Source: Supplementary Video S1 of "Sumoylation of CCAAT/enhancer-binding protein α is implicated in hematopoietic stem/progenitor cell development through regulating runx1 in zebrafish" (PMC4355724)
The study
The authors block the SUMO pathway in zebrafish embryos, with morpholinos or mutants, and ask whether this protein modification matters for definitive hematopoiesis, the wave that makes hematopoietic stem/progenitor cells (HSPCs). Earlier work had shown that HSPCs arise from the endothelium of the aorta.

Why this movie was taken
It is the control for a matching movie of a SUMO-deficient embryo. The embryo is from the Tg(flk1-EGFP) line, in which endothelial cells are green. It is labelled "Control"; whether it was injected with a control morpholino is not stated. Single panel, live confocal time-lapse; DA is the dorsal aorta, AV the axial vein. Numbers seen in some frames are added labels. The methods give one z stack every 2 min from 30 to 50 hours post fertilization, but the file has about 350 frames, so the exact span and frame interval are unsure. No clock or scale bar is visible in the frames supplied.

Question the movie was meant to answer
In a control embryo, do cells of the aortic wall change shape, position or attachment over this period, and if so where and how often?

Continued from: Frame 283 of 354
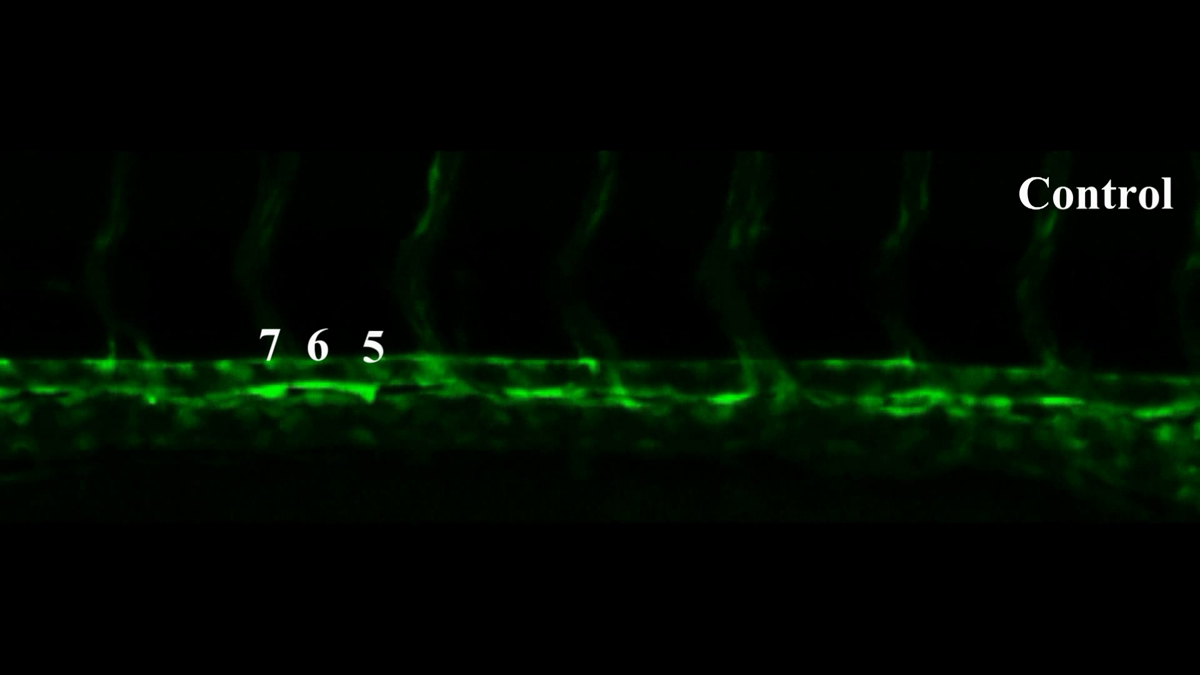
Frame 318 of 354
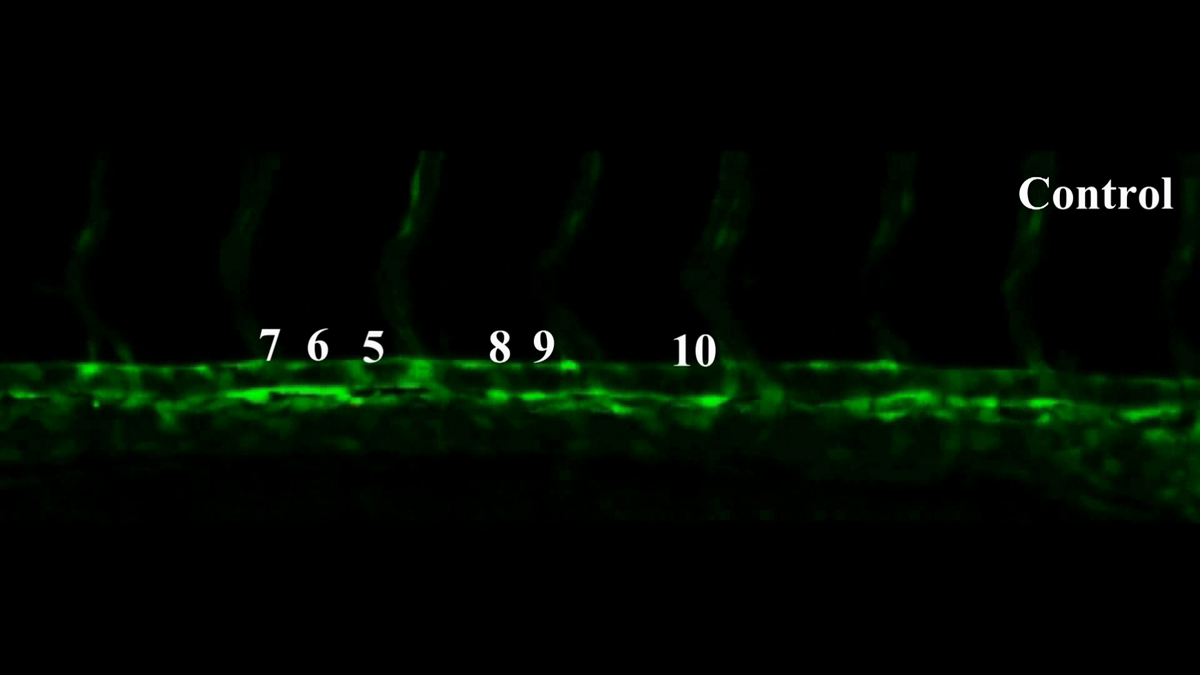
Cell "5" stays bent out of the aortic floor and is working toward exit. Its downward tip first rounds into a knob, then slants tailward and thins at mid-interval. By the end it forms a small foot under the floor, reaching tailward, with a dark gap between it and the thin wall above. The cell is still joined to "6", so it has changed how it bulges rather than let go. I see no released cell beneath it.

The long floor cell between the fourth and fifth intersegmental vessels resolves into two, so this stretch probably holds two adjoining hemogenic candidates rather than one. Its even flk1-EGFP strip first thins in the middle, then parts into two short, thick segments, which the authors label "8" and "9". This supports the two-cell reading of the earlier notch. The gap could reflect each cell contracting at a shared junction, but division or a focal shift could also produce it. Both stay in line with the floor, as does "10", a thick body beside the sixth root that was already stout at the start of this interval. The hooked roof cell draws in its luminal tip, again fitting local reshaping.

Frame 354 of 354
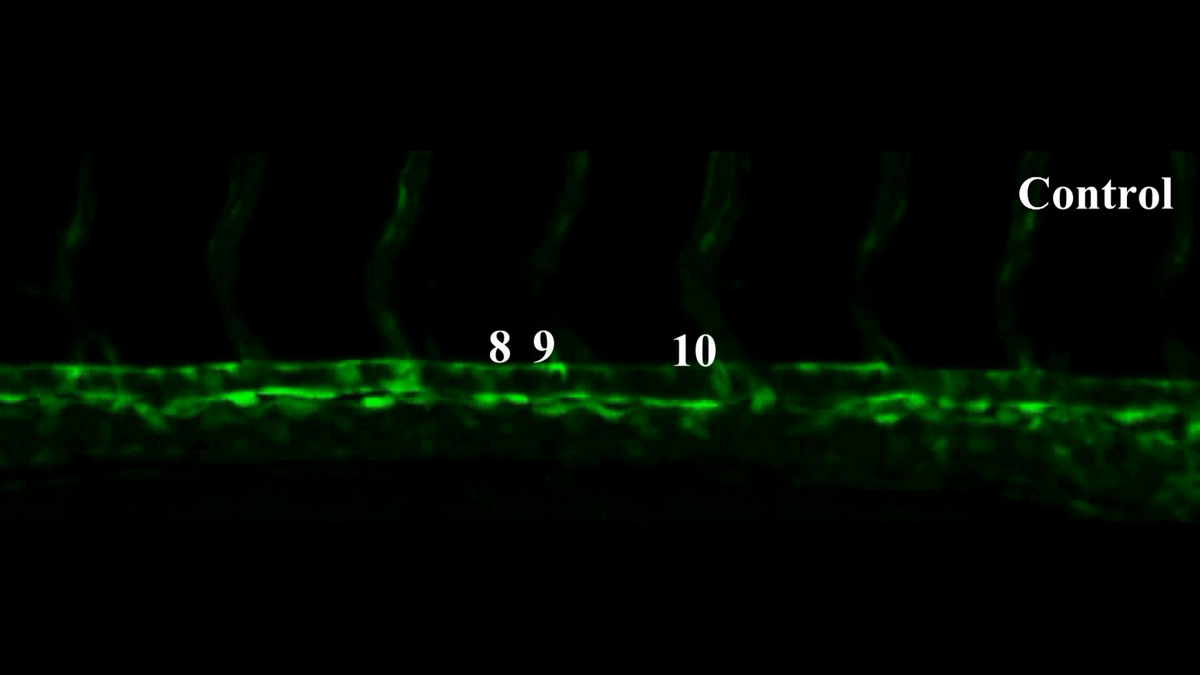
Cell "5" now completes the most convincing exit of the movie: it leaves the aortic floor and compacts in the space between aorta and vein. Its foot first lengthens tailward under the floor while still joined to "6". The link then breaks within a few frames, at about frame 327, leaving an irregular, elongated flk1-EGFP-positive body. Over about 15 frames this shortens by roughly a third into a compact oval that stays just under the wall. From first bend to break, the process takes some 50 frames, about two hours if frames are 2 min apart.

A thin strip of floor persists above the body, and I see no open breach, which fits neighbours sealing the wall as the cell leaves. Losing its last junction probably let cortical tension draw it together. I see no division, though a remaining contact outside this plane is possible, and entry into the vein is not shown.

Cell "6" stays a long strip in the wall and "7" a thick body. "8" and "9" remain short and in line with the floor, while "10" looks thinner but not released. Emergence in this control is therefore local and asynchronous, with many candidates but few traceable exits.

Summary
The dorsal aorta carries blood while some of its floor endothelium is probably hemogenic: these cells bend out toward the vein as HSPCs while neighbours keep the wall sealed. Without a clock, I give times as frames within a nominal 30–50 hpf.

From the start, plump neighbours "1" and "2" sat in the floor near the second intersegmental vessel. "2" shortened (77–97), parted from "1" at about 126 and was gone from the wall by about 138. "3", between the seventh and eighth vessels, compacted and then vanished from the floor (186–195). Its neighbour "4" rounded up and appeared to divide in the wall (248). By 283 "5", between the third and fourth vessels, bent toward the vein; it stayed bent, broke from "6" at about 327 and compacted beneath a persisting floor. The long cell between the fourth and fifth vessels resolved into "8" and "9"; both stayed. A probable venous sprout joined the second intersegmental vessel by about 220. I saw no cell enter the vein.

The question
Yes in kind, only partly in number. Aortic wall cells change shape, attachment and position, mainly in the floor, at scattered sites and different times. "5" leaves convincingly. "2" is a probable exit and "3" a possible one, though neither can be followed clearly once off the floor. "4" divides rather than leaving. "1" and "6"–"10" show no exit I can trace, and the roof cell near the fifth vessel reshaped but stayed.

Frequency is not settled. The labels run to 10, probably the authors' count of emerging cells, but many labelled cells are still in the wall at the end. Focal shifts, venous overlap and the uncertain frame interval prevent a rate. HSPC identity and any SUMO effect need other evidence.

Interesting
First, rounding had two outcomes: "2" rounded and was lost from the wall, while "4" rounded and split in two. Rounding alone is therefore a poor count of exits. I am fairly sure of the split; division in the wall is also known in other zebrafish aortas (PMC6105311). Test with a nuclear reporter and a runx1 reporter, following both daughters.

Second, candidates often sit side by side ("1"–"2", "3"–"4", "5"–"7", "8"–"9") yet change out of step. Neighbours might share a hemogenic fate, some as sisters, or delay each other's exit through shared junctions. Clustering is moderately sure, its cause a guess. Test by mosaic lineage tracing with junction reporters, and by laser-cutting one junction.

Third, sprouts cross the aorta beside the second vessel and probably near the sixth root. The first joins its intersegmental vessel in a Y. In other work this can turn the vessel into a vein once its aortic root regresses (PMC6737902); here that root remains. I am fairly sure for the second vessel, less for the sixth. Test with arterial and venous reporters, blood-flow imaging and Vegfc–Flt4 inhibition.

